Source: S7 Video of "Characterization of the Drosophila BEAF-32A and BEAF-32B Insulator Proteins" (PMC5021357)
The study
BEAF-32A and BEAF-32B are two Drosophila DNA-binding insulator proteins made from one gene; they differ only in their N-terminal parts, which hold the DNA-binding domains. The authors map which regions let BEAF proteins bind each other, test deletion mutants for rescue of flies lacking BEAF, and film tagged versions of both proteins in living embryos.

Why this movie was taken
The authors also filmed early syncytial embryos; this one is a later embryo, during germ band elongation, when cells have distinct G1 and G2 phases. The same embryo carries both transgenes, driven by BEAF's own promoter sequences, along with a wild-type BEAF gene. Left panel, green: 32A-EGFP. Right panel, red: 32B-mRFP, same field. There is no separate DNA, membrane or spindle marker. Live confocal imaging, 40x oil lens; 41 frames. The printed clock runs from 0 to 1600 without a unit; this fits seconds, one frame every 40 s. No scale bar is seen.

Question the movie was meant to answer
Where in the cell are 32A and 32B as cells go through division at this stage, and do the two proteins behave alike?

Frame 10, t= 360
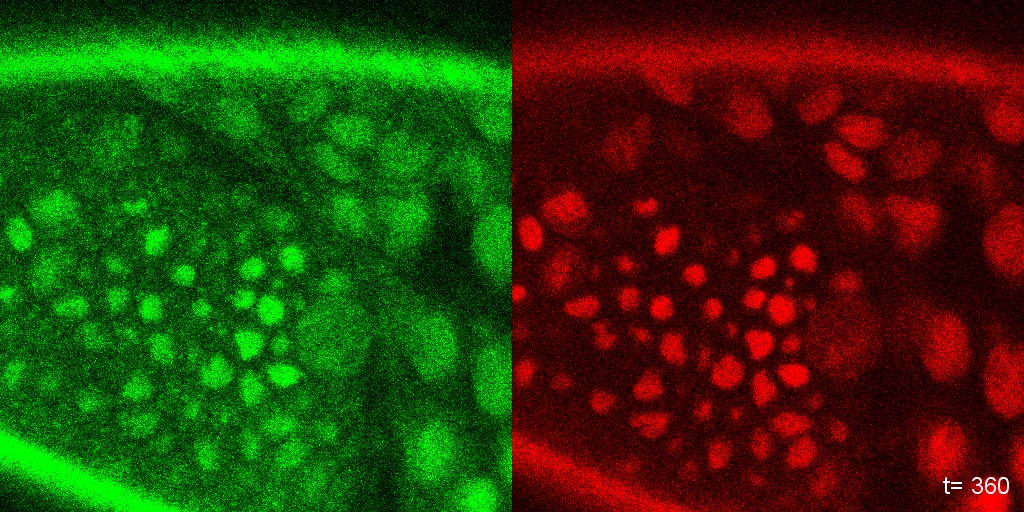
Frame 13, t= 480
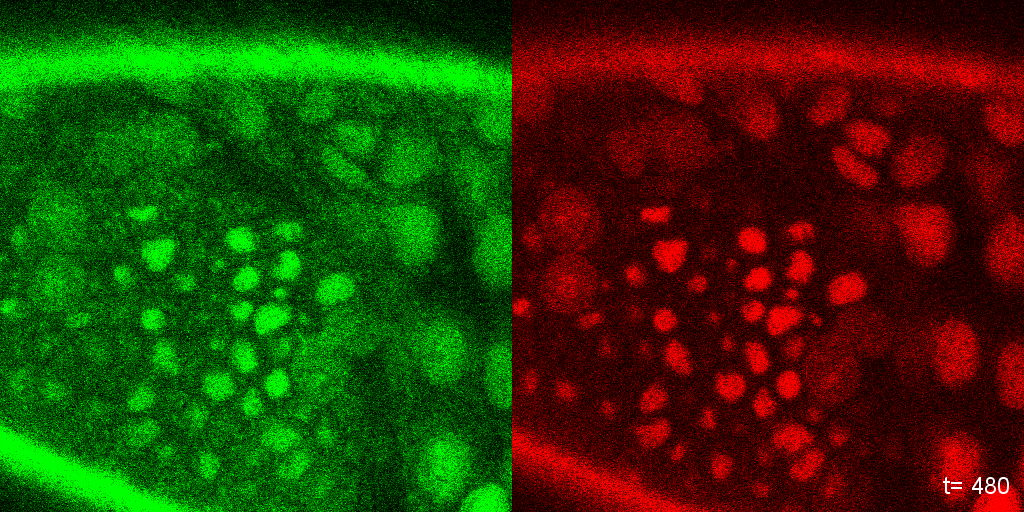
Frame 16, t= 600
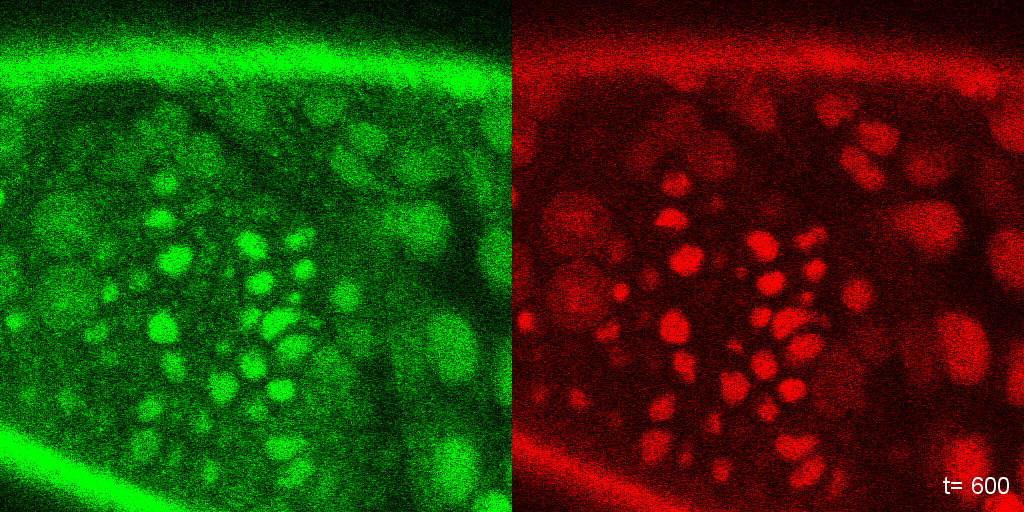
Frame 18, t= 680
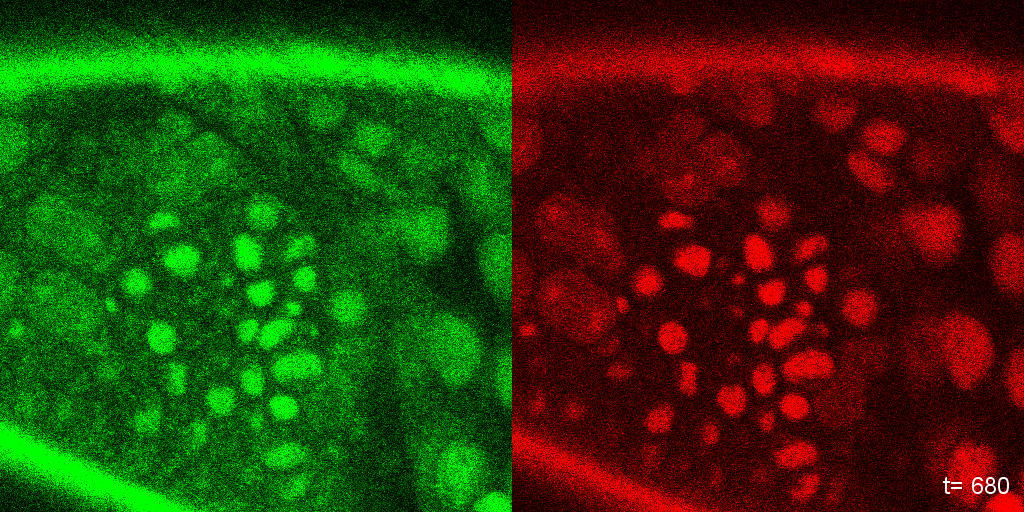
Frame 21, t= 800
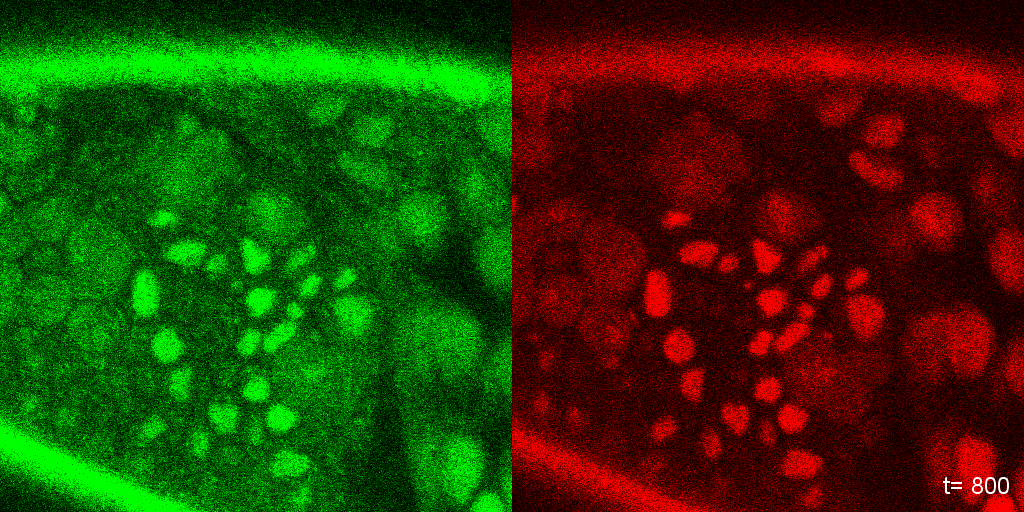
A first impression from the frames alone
Nuclei enter the plane, enlarge and brighten just before they release BEAF. The frames repeatedly show the same order. A nucleus that was absent, dim or small becomes large and bright over roughly 1-3 minutes, and then both proteins spread into a broad pale cell. Examples are the fold-edge nucleus that grows through t=600-680 and is gone at t=720, its neighbour that brightens from t=640 to 760 and is open at t=840, the upper-edge nucleus that appears around t=640-680 and opens at t=800, and the one that appears at t=1400 and opens at t=1480. The notes mostly called the brightening drift into focus, but random drift would not be followed so often by envelope opening. In columnar epithelia, nuclei commonly move toward the apical surface before mitosis. I infer that BEAF is reporting this migration, perhaps combined with late G2 swelling or import.

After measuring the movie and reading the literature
Nuclei grow into view just before dividing
In one living fly embryo, 10 of 12 nuclei seen starting to divide had swept into, or swelled within, the imaged layer during the previous 200 seconds, which fits the known habit of nuclei moving to the tissue surface and rounding up before division, although depth itself was not measured.

Depth was not measured and cannot be: the movie has one plane and no membrane marker. What can be checked is whether nuclei grow and brighten before BEAF spreads through the cell.

They do. I traced 13 such openings back and kept 12. In 10 of 12 the nuclear section at least doubled within 200 s, several from no signal, and green rose with red. One of the ten (E4, 2.03-fold) is borderline. All four examples given by the first reader check out. Neighbours did not change in the same windows (median log2 change 0.07) and the eggshell edge kept its width, so focus drift is not the cause.

Openings can be seen only in the plane, so growth might simply come with being large and in view. I therefore scored 24 large, bright nuclei not seen to open, by the same rule. Eight of 24 had doubled at their own peak size, against 10 of 12 openers (p=0.012). The link is real but not exclusive: a third of controls also grew, two openers (E7, E8) did not double, and only 11 of 37 surging tracks were openers. The control tracks were not all checked by eye. Large size is also associated with opening: none of 351 small-section observations, but 17 of 82 of the largest, opened within three frames.

The cause is inferred. E7 and E8, in plane throughout, kept a flat central signal, so BEAF need not build up; but many pixels are clipped and these are two nuclei. E7 grew 1.35-fold, so some swelling is possible. The simplest account is movement into a plane near the site of division, plus rounding. That this is apical, and that opening is envelope breakdown, are not shown.

The paper does not describe it. Fig 5G/H, cropped from this movie, starts when E1 and E2 are already bright; the text covers where BEAF is before, during and after mitosis. S3 Fig is syncytial, as are the two movies opened, so the finding rests on one embryo.

Abrupt apical nuclear movement with mitotic rounding is described in the Drosophila wing disc, and directed apical movement before mitosis in zebrafish retina. This is most likely the same known behaviour seen in another tissue, not a property of BEAF. Three of 12 openers seemed to dip before the final rise, without a control. Z-stacks with histone and membrane markers would settle movement, rounding and swelling.

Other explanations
1. Rounding without net displacement (long nucleus seen end-on becomes a sphere): for, small early sections and round late ones; against, E1, E2, E6, E9, E12 and E13 start with no or nearly no signal at that spot. Part of the 0.7; not separable.
2. Late-G2 swelling as main cause, about 0.1: for, E7 grew 1.35-fold; against, E8 did not grow steadily (1302 px at f24, 1178 at f30) and swelling alone does not readily make a nucleus appear from nothing. An added contribution is not excluded.
3. BEAF import or concentration as main cause, about 0.05: for, 32A enters nuclei just before prophase in syncytial embryos; against, centre signal flat in E7 (red 213 to 211) and E8 (about 220 to 232). Weak test: 31% of red and 44% of green pixels in E7's centre are clipped, and it is 2 nuclei.
4. Jostling or tissue flow unrelated to division, about 0.13: for, 8 of 24 controls grew and many surges did not lead to opening; against, 10 of 12 versus 8 of 24, and the size trend.
5. Focus drift, about 0.02: neighbours and vitelline edge say no.
6. Selection: an opening is seen only in plane. The size-matched control addresses this in part; openers still grew more often.

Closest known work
Nearest, opened: PMC7342018, Drosophila wing disc: undirected nuclear motion, then a sharp switch to apical movement shortly before metaphase, coupled to myosin enrichment and mitotic rounding; it says Drosophila pseudostratified epithelia move nuclei coincident with rounding, citing the wing disc and a short neuroepithelium. Same: abrupt change just before division. Differs: larval disc, measured depth, 11-16 min of upward movement; here, 200 s or less of growth in one plane. Left as new: only this instance, counted with BEAF tags in a germ-band-stage embryo.
Also opened: PMC2791877, zebrafish retina, random motion then brief directed apical movement before mitosis; PMC6707767, mitotic rounding in the Drosophila tracheal placode, passages read do not track nuclear depth; PMC5374399, nuclear volume in early Drosophila embryos, passages read do not treat pre-mitotic depth.
Abstract only: PMC7538155, PMC11659106, PMC10338514. BEAF search showed no other live mitosis study.

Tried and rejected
Focus drift and frame intensity change. Low-threshold tracking merged nuclei with pale fragments; replaced by strips checked by eye for openers. That a surge alone predicts opening: rejected. Random-window p value of 0 in a check: not used, because windows in a track are not independent. Volume test: impossible in one plane. Concentration test: limited by clipping. Syncytial movies as depth controls: not informative.

